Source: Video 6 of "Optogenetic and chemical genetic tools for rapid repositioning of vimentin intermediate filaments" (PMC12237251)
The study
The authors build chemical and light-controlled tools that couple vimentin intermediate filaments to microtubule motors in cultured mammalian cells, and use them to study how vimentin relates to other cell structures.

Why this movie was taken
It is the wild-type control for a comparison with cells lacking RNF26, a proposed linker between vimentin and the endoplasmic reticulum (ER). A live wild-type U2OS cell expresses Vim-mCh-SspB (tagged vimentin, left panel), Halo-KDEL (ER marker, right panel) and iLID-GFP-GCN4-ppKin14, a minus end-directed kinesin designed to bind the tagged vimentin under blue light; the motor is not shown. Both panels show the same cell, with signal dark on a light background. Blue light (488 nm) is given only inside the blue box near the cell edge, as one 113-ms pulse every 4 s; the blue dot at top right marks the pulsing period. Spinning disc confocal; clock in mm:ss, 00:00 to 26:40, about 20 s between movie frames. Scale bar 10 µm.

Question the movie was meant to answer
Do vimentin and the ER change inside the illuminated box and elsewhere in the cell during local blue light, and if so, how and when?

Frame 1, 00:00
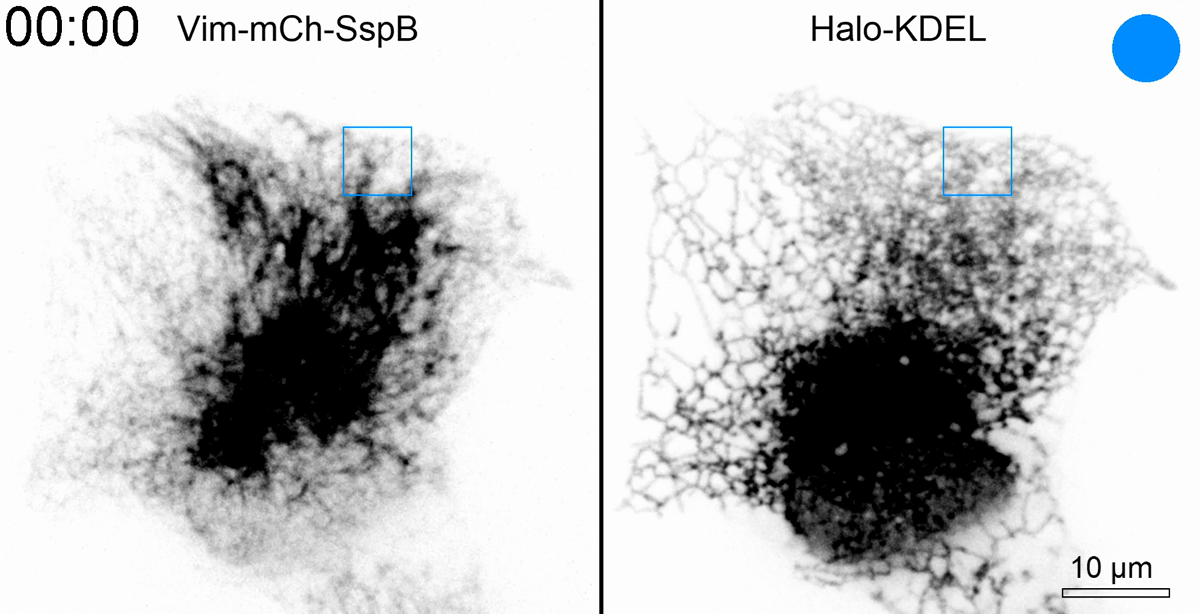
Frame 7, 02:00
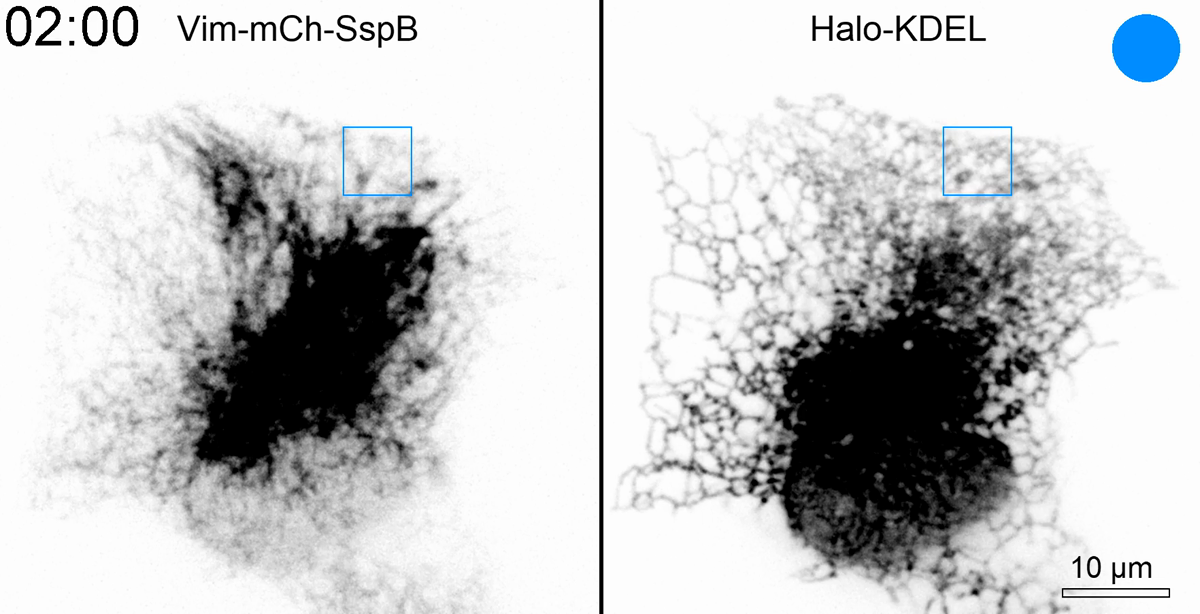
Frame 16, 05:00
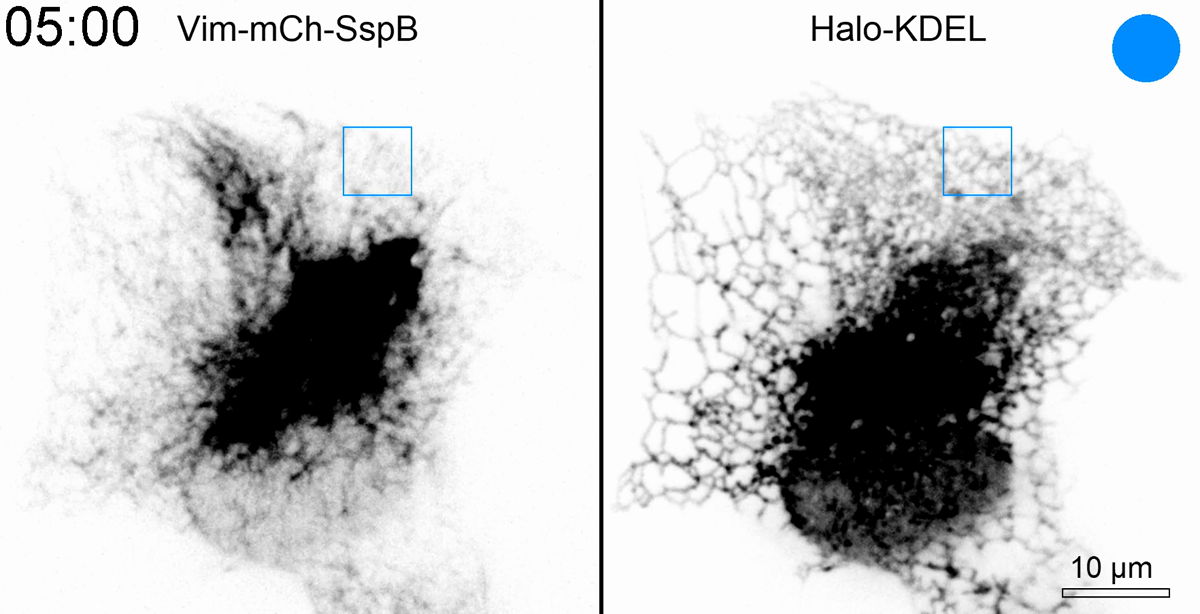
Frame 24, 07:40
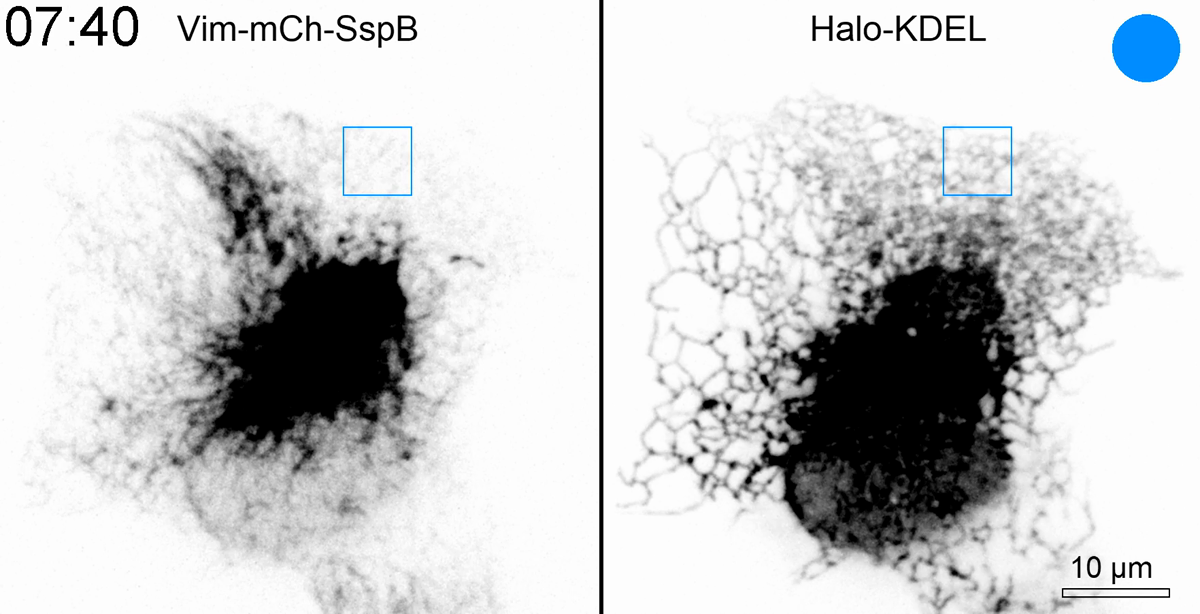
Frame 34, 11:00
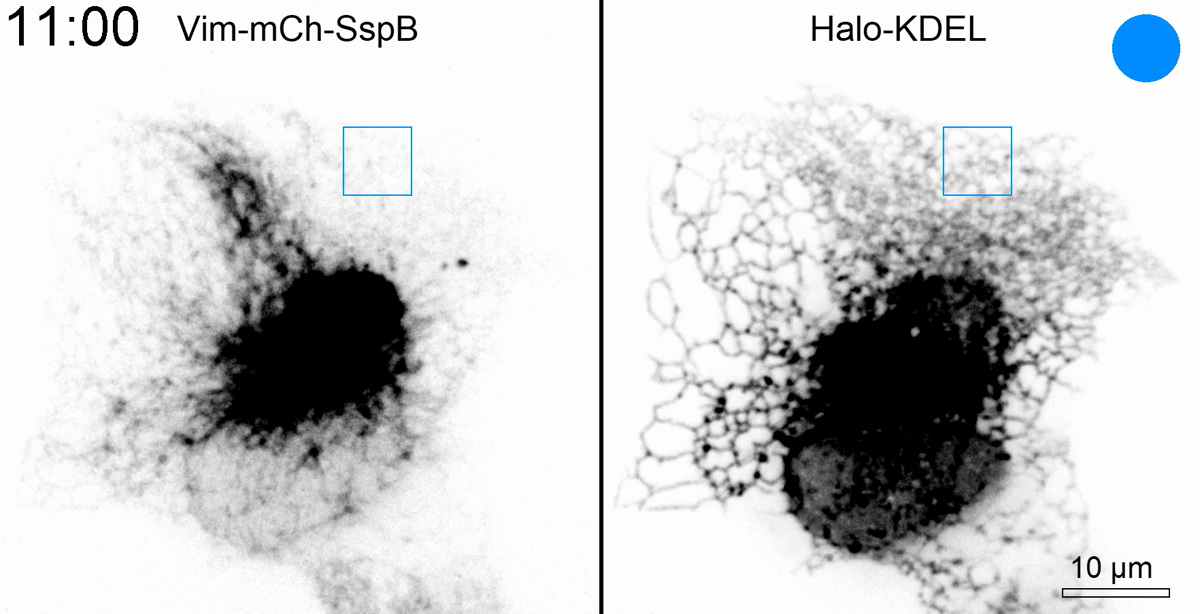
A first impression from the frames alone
Local light makes the vimentin network shorten from both ends, moving its far end and embedded ER toward the light. Frames: the end away from the box advances toward the lit side while the box-facing edge retreats. An ER-free spot in the perinuclear ER moves the same way until about 07:40, then reverses. Established: a minus-end motor should carry cargo toward microtubule minus ends. Inference: the elongated network behaves as one connected contractile body, and its convergence point lies inside the mass, not at the nucleus-side end. Small activation could thus displace perinuclear organelles toward the stimulus. Alternatives are minus ends clustered at a centrosome on the lit side of the nucleus, or microtubules themselves being dragged.

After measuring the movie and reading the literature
Local light can drag far-side vimentin toward light
In two of the four locally lit cells measured, the unlit far end of the dense vimentin network clearly moved several micrometres toward the lit side, and in this cell internal membrane and the nucleus moved that way too; the cause is not settled.

The cause of this motion is untested: motor, microtubules and centrosome are not imaged, the box was not moved to the other side, and my fit of a convergence point failed. What follows separates what is seen from what is inferred.

Seen in this cell. Blue light in a small edge box clears vimentin there to 16% by frame 24. The far end of the dense vimentin mass, beside the nucleus, meanwhile advances about 3.5 µm toward the lit side while the box-facing end retreats 4.4-4.8 µm, at three thresholds. Tracked texture agrees, against a nearly still left periphery. An ER-free spot moves 2.8 µm the same way, turns at frames 24-31 and returns 1.9 µm; the nuclear lower edge rises 0.6-2.1 µm. So the observation holds, but about half of the upward perinuclear motion is shared with the nucleus, which the first reader did not separate.

Repeats. The far end clearly moves toward the box in 2 of 4 locally lit cells measured. The second is the lower cell of Video 8: the mass shortens from 36.6 to 21.1 µm, with 10.2 µm from the far end and 5.2 µm from the near end, while the nucleus region stays nearly still. The upper Video 8 cell is ambiguous, and the RNF26 knockout cell shows only a slow flow that drift could explain. Stills of a fifth cell (Fig. 2K) do not obviously show it. Five dark minutes in Video 5 show almost no inward flow.

Inferred. A connected network pulled from one side would shorten as a whole, and motors walking inward would push microtubules outward. The left vimentin, kept at 0.91-0.93, speaks against full activation of the cell. But vimentin below the nucleus also falls (0.82, later 0.64), the unlit upper-left bundle moves toward the mass, and the ER spot reverses under continued light. Spread of the soluble motor with collapse on a centrosome on the lit side remains almost as likely. The reader's 'one contractile body' is possible; the convergence point inside the mass is not established.

The source paper measures only the box and says that local light leaves vimentin elsewhere unaffected; its stills in Fig. 8A and 9A show far-side change without describing it. It is the only paper I opened; searches found no other report. A box on the opposite side with a centrosome marker would decide.

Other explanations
1. Activated motor spreads from the box and the dense network collapses on a centrosome that happens to lie on the lit side of the nucleus: about 0.42. For: ppKin14 is diffuse when unbound; whole-cell light gives similar compaction; upper-left bundle and sub-nuclear vimentin also change; ER spot reversal. Against: left vimentin is barely depleted, though a graded spread would allow this; far end outran the near end in Video 8 lower cell.
2. Spontaneous movement of nucleus or cell, about 0.10. For: no pre-light baseline here, and the nucleus moved. Against: still left periphery; Video 8 nucleus nearly still while vimentin moved; Video 5 inward flow 0.14 px/min dark, 2.32 px/min after light (one other cell, whole-cell light).
3. Saturation, focus or bleaching, about 0.03. Against: three thresholds, tracked texture and spots.
Rival 1 and the best reading can act together.

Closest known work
Nearest, and the only paper opened: PMC12237251 (source). Same tool and cells; it reports collapse at the MTOC under global recruitment, local clearance under local light, and ER and mitochondria moving with vimentin. Left as new: measured motion of the unlit far end toward the lit side, with nucleus and perinuclear ER shifting in this cell.
Abstracts only, not opened: PMC11137025 (vimentin in force transmission and microtubule reinforcement), PMC12127793 (vimentin motion in live cells, peripheral pool more constrained), PMC6590062 (vimentin rings deform the nucleus), PMC12989643 (review of the vimentin network). None of these openings describes far-side motion toward a local stimulus. The search is limited to open titles and abstracts.

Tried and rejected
Single radial convergence point: unstable, counts against the reader's placement of it.
Video 8 upper cell: the vimentin centroid moved 2.7 µm left, toward the box in x but not in y, and both sides moved in (x 657 to 707 and 1063 to 1013), so it is ambiguous; flow (-0.12,-0.08) µm/min on its right side. Its mitochondrial centroid was contaminated by the label and not used.
Video 7: within 7.8 µm of the box vimentin moves away; beyond 15.6 µm the median is 0.00-0.04 µm/min toward the box in frames 1-13 and 0.06-0.16 in frames 25-46, several quartile ranges include zero, and cell drift is not excluded.
Checks returned no output and were replaced by checks. The Video 8 lower 1st-percentile edge in a check mixed in the dim tail and was replaced by the band profile in a check.
My first version overcounted the repeats (three further cells), gave the nuclear edge shift as 1.1-2.1 µm, and left out the sub-nuclear loss and upper-left bundle; these are corrected here.

